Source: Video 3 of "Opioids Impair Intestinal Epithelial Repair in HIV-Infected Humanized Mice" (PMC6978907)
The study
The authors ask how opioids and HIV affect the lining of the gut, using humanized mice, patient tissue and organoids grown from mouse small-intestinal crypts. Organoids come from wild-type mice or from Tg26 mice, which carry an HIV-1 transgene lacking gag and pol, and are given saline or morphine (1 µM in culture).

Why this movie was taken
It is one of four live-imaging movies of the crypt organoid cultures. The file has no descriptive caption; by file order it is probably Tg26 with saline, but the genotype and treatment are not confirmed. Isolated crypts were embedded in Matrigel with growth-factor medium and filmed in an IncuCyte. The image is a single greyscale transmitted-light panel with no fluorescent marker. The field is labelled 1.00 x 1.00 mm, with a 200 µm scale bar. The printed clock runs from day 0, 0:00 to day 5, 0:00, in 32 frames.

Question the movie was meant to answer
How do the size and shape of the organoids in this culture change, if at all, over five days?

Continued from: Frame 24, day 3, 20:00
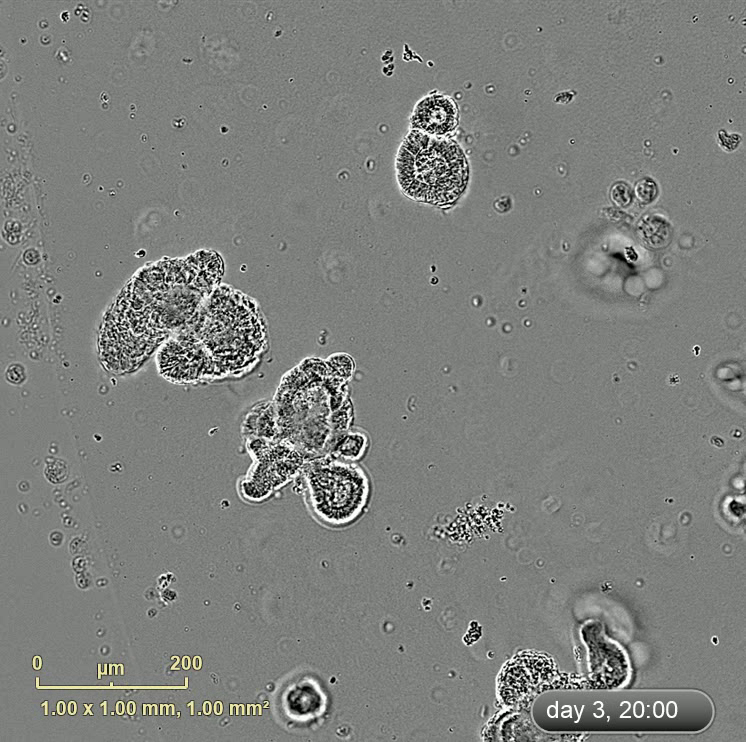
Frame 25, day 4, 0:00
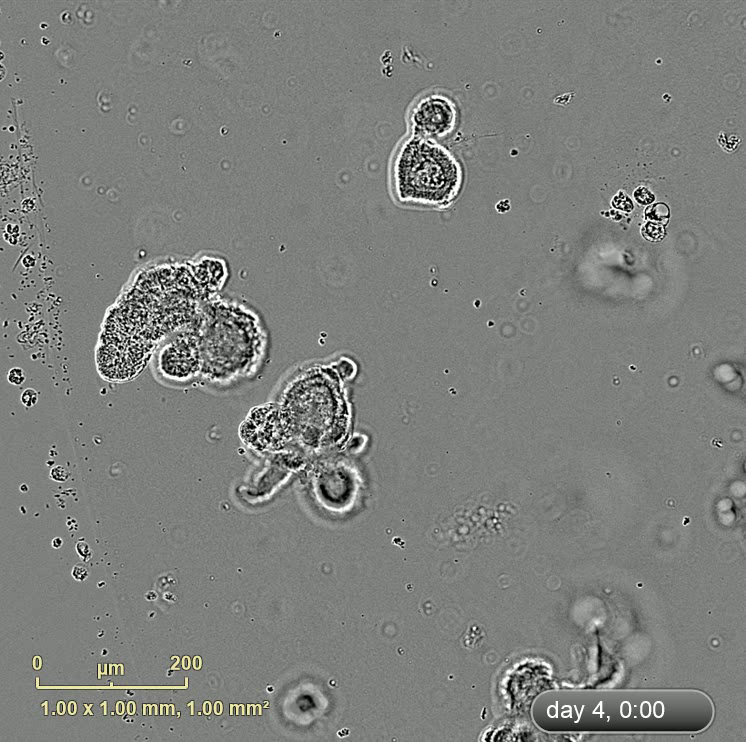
The organoids are refining their lobes more than growing over these 4 h, though a shift in focal plane limits size comparisons. In the touching pair, the crescent-shaped member's end knob stands out on a narrower base, while its neighbour's side lobe rounds up to about 55 µm and a gap opens where it had abutted the crescent. Epithelial bending and tension could shape both; Paneth-cell niches remain unseen.

The upper organoid keeps its length, and its lobe now meets the body through a narrow neck with a continuous border, which favours a stalked bud over one being pinched off. Fine straight lines beside the neck lie along the track the organoid migrated over on earlier days and were already there on day 2, so they are probably matrix strands or residue left behind and say little about tension at the neck.

In the largest organoid, a concentric band surrounds the granular interior, supporting an epithelium around a lumen with shed cells. The arm and lower body are out of focus, so their apparent thinning is not evidence of cell loss.

Among the small spheres, a clear, thin-walled one appears beside a granular one where a larger sphere had been. Fluid swelling, possibly in dying cells, is one explanation.

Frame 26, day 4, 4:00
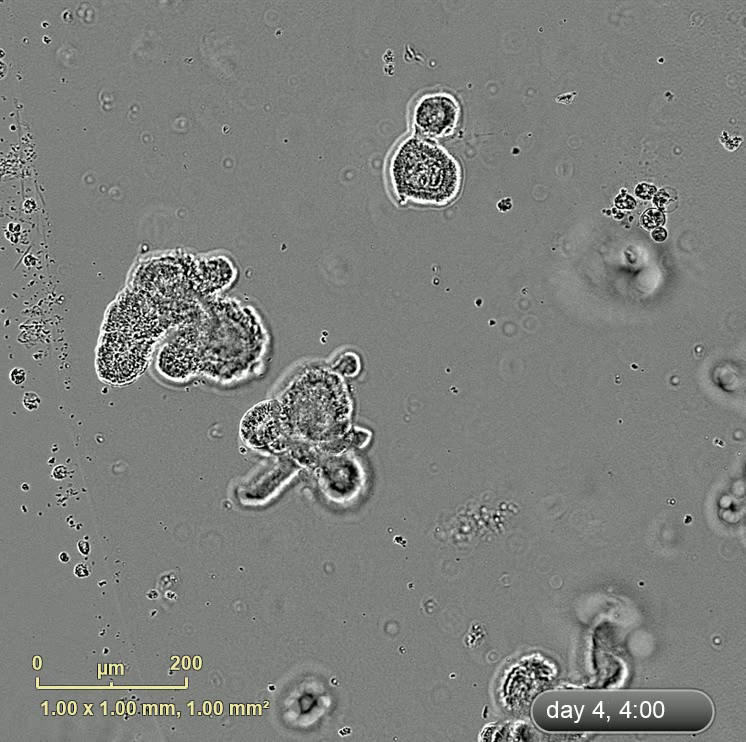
The organoids keep extending and rounding their existing lobes; the touching pair also gains about 7% in outline area, while the other two change little in size. In the pair, the crescent-shaped member's knob reaches about 13 µm further out and broadens, while a new indentation on its outer flank sets off a rounded upper lobe. Progenitor division plus epithelial bending would explain this multilobed shape, though focus may expose some creases. The neighbour's side lobe stays broadly continuous with its body.

In the largest organoid, the flank lobe rounds up with cells radiating from a small centre, which supports a crypt-like bud around a narrow lumen. The arm is now a straighter, round-ended tube, so my description of it as branched looks doubtful. The top knob sits on a narrow stalk, and the lower body lies closer to the main mass, its tissue continuity still unproven.

The upper organoid keeps its neck and length while its body rounds. Among the small spheres, the clear thin-walled one is no longer evident and its neighbours have rearranged; it may have ruptured or collapsed, consistent with a transient blister.

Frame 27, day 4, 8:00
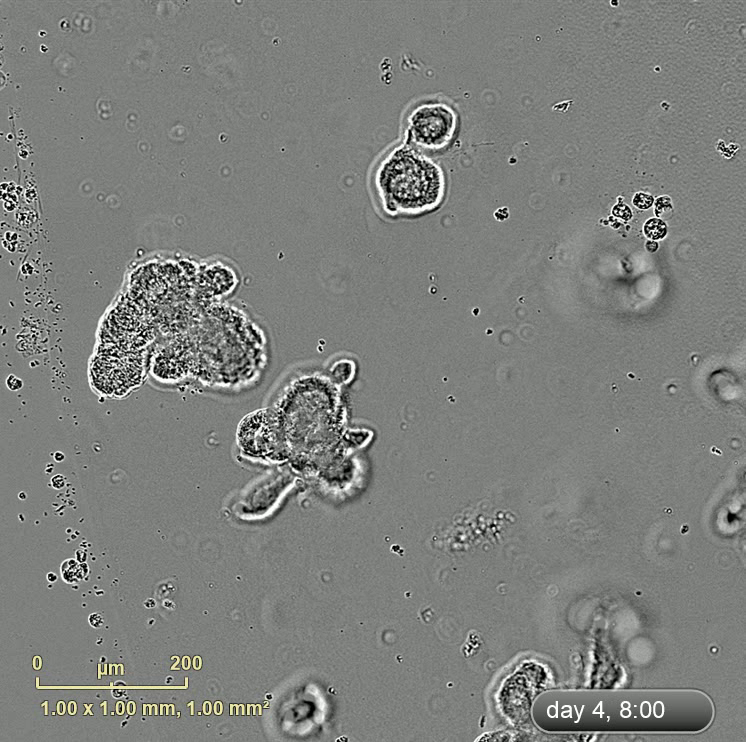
The organoids mainly bend and shift about their connections over these 4 h, without clear overall growth. The upper organoid's main body swings about 17 µm sideways relative to nearby debris while its lobe stays put, and the neck draws out into a thin strand along one flank. Cell traction or tissue tension could drive this; if thinning continues, the lobe may separate, so I now hold my stalked-bud reading less firmly.

In the touching pair, the gap between the crescent-shaped member and its neighbour's side lobe nearly closes. The crescent's far end becomes a more distinct lobe behind a crease, consistent with epithelial folding or early crypt budding.

The largest organoid's side knob becomes longer and more pointed. Its lower body now overlaps the main mass, but blur leaves movement and tilting hard to separate. Along the debris line, round cells form a tighter cluster, suggesting motility and adhesion, although local drift is possible.

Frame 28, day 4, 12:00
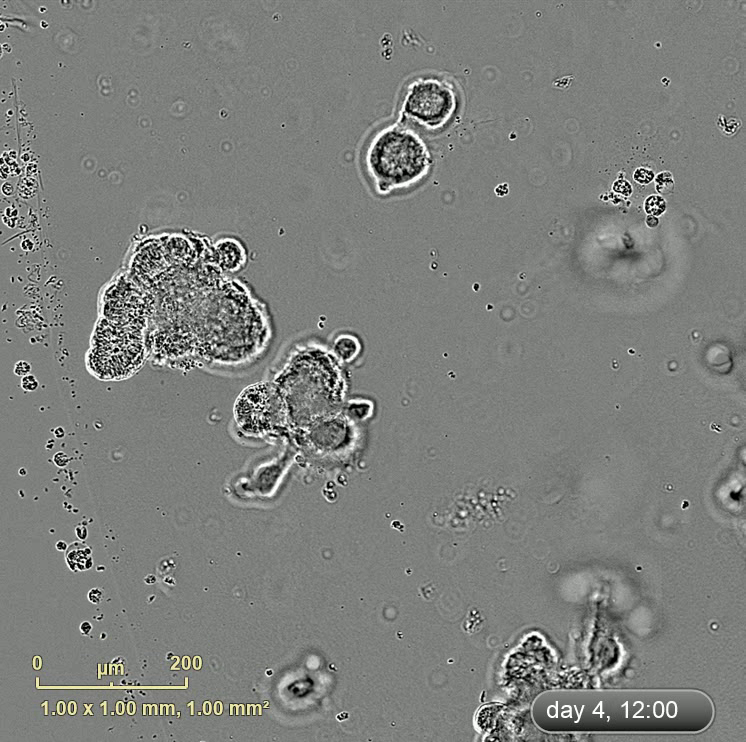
The two members of the touching pair can no longer be told apart where they meet: the groove between the crescent-shaped member and its neighbour, still visible 4 h ago, is gone, and a continuous granular region now spans both. The epithelia may be fusing, which would let them share a lumen, but one body overlapping the other in depth could look the same. The pair's outline area also grows by about 5%, while the other organoids do not clearly grow.

The crescent's knob rounds up and extends about 15 µm outward, with small arched lobes beside it and clear radial striations at the far end. This fits columnar epithelium folding into crypt-like buds. The neighbour's side lobe loses its smooth edge, and granules line it where the loose cells were left on the first day, so these may be the old cells pushed aside or uncovered; new shedding is possible but not shown.

In the upper organoid, the body swings another 15 µm or so sideways relative to nearby debris while its lobe barely moves. The thin strand between them persists, so complete separation is not evident.

In the largest organoid, the lower body shifts further over the main mass, and rounded cells appear where it had been, probably shed or left behind. The arm narrows to an irregular spindle, suggesting contraction or cell loss, or tilting. The side knob shortens again, so its pointed extension was not sustained growth.

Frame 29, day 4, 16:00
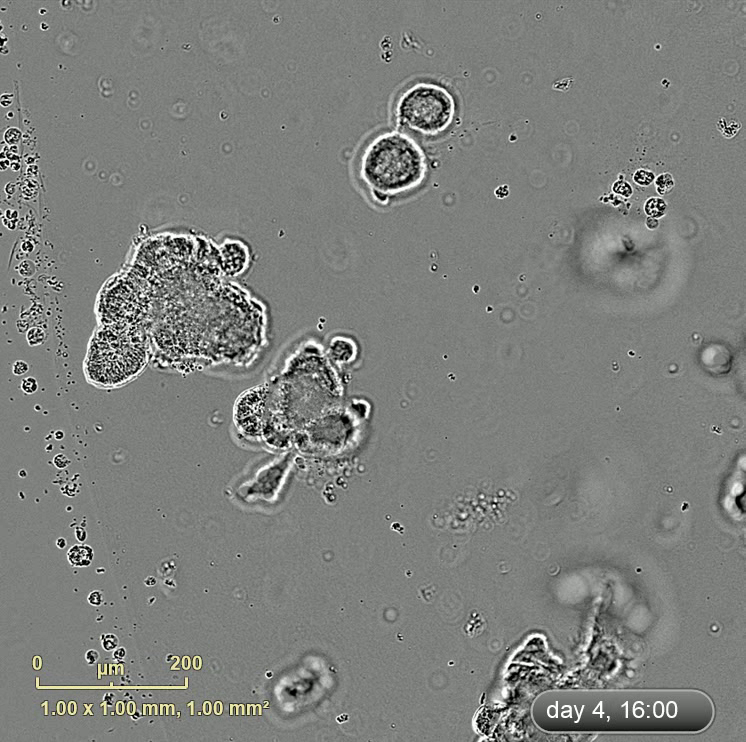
The organoids keep remodelling and now diverge: the touching pair still extends, its span rising by about 10 µm, and some of its lobes stay rounded and orderly, while the other organoids do not clearly grow and parts of the epithelium become angular or are bordered by loose cells. In the pair, the crescent-shaped member's far-end lobe extends about 10 µm as the crease above it deepens. Its clear radial striations fit columnar epithelium in a crypt-like bud. The small arched lobes beside its knob are no longer distinct, so they were not stable buds. The neighbour's smooth outer edge becomes ragged and angular, suggesting local contraction or lost lumen pressure.

In the largest organoid, the main body changes from domed to peaked, its flank lobe narrows and its side knob shortens. More rounded cells border the lower body, consistent with continuing shedding, though refocusing may reveal some. The arm widens into an angular wedge, which weakens my suggestion of cell loss there.

The upper organoid's body and lobe round up and shift together by about 6 µm, keeping their spacing, so they still behave as a tethered unit. The body's pointed tip becomes a small attached cap, possibly an extruding cell.

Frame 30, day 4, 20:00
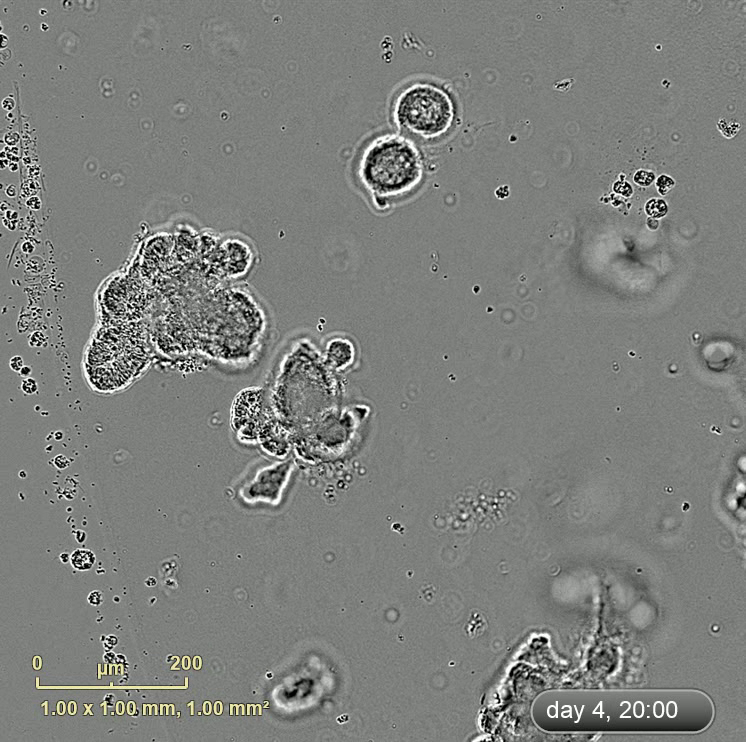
The organoids keep folding their epithelium into lobes, and only the touching pair still clearly enlarges, its span rising by roughly another 10 µm. In the pair, the crescent-shaped member's upper rim, a broad arch 4 h ago, is now divided by clefts into small rounded lobes beside its knob. Their return makes my dismissal of them premature: they may be recurring folds or early buds coming in and out of focus. The crease above its far-end lobe becomes shallower, so that lobe is not steadily pinching off. Its neighbour's ragged edge rounds up again, so any contraction or loss of lumen pressure was reversible, or partly a focus effect.

In the largest organoid, the flank lobe gains a second rounded lobe below it, consistent with epithelial bending and progenitor division, though no Paneth-cell niche is visible. The main body becomes a narrower oval, while the arm shortens and the side knob sharpens, probably through shape change or tilting.

The upper organoid stays tethered and similar in size. Its small cap draws out into a point again, which favours a flexible protrusion over a departing cell.

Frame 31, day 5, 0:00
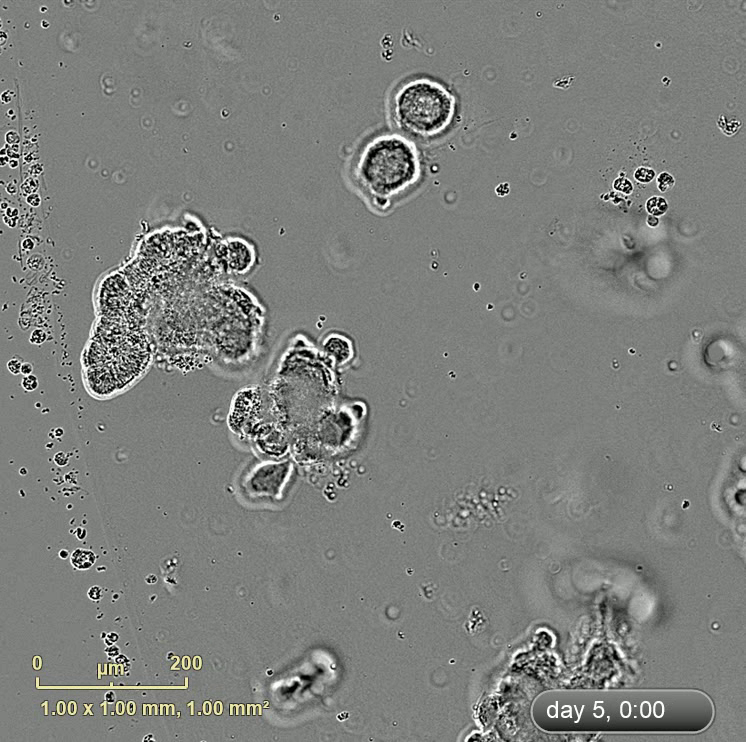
The organoids continue to fold and reshape, with only local extension in the last 4 h. Near the lower edge of the field, another organoid's rough peak becomes a rounded knob about 30 µm wide on a narrower base, consistent with epithelial bending or early crypt budding, although rotation is possible. Beside it, a thin strand becomes a shorter, broader column bordered by loose cells, suggesting retraction or cells gathering along tensed matrix. The pale lobes above it draw together, but they are too blurred to identify.

In the touching pair, the crescent-shaped member's far-end lobe extends about 9 µm, while its small upper lobes merge into an arch, favouring transient folds over stable buds. No boundary between the two members can be traced. The largest organoid's side knob rounds up, and the upper organoid remains tethered and similar in size.

Over five days, several compact crypts became lobed, with the pair's span rising from about 98 µm on day 1 to about 280 µm. Growth and budding fit net progenitor expansion, but genotype, treatment and Paneth-cell niches remain unconfirmed.

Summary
Intestinal crypt epithelium grows when stem cells and progenitors add cells faster than cells are shed; in other work, Paneth cells organise buds by supplying niche signals. None of these cell types can be identified here. Until about day 1, 16:00, the surviving crypts stayed compact and closed, changing shape and moving through the Matrigel more than they grew. Sustained enlargement followed, probably from net cell production with some fluid entry. By day 2, 12:00 the largest organoid had lengthened from about 115 to 160 µm, and two organoids that had met by day 0, 16:00 grew while touching.

From day 3, 0:00, growth continued alongside folding and lobing. The upper organoid pushed out a knob that became a rounded, stalked lobe. An out-of-focus body had looked three-lobed even earlier, by day 2, 16:00. From about day 4 the organoids diverged: the touching pair kept enlarging and lost its visible boundary, while the largest organoid stopped gaining area and was bordered by rounded, probably shed cells. Necks stretched and some lobes came and went. A grainy cluster never formed an epithelium.

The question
Partly answered. The organoids clearly became larger and more irregular over five days: they are compact at day 0, 0:00, enlarged but mostly rounded at day 2, 12:00, and lobed at day 3, 12:00 and day 4, 4:00. From day 3, 0:00 to day 5, 0:00 the pair's outline area roughly doubled, whereas most of the largest organoid's gain came before day 4. By day 5, 0:00, the pair spanned about 280 µm, against about 98 µm on day 1, although reduced overlap contributed to the rise. The response was uneven, because one cluster failed and a small body became separate spheres. Focus shifts and overlap limit size measurements, and bud identity is unproven. One field with unconfirmed genotype and treatment, and no labelled control, cannot show an effect of HIV-1 proteins or morphine.

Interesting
1. The upper organoid's lobe widened from about 40 µm at day 3, 8:00 to nearly 80 µm at day 5, 0:00, while its main body became slightly smaller, leaving two near-equal spheres joined by a tether. Cells may be moving into the lobe, or the lobe may be proliferating while the body loses cells, possibly toward fission. The lobe's growth is fairly certain, the body's small shrinkage less so. Membrane-labelled 3D imaging with EdU and Lgr5 or lysozyme staining would test this.

2. The touching organoids moved together and kept a visible boundary for about three days, but by day 4, 12:00 it could no longer be traced. Persistent basement membrane might delay fusion until it is breached. Long contact is certain; whether the epithelia and lumens finally joined is not, because overlap in depth could hide the boundary. Mixing two differently labelled cultures and staining laminin would test it.

3. Rounded cells accumulated along the gel's debris line, the first by day 3, 4:00 and many by day 3, 12:00. They could be motile stromal or immune cells, proliferating survivors, or shed epithelium. Their accumulation is fairly certain, their identity unknown. EpCAM, CD45, vimentin and viability staining, with faster imaging, would distinguish these.

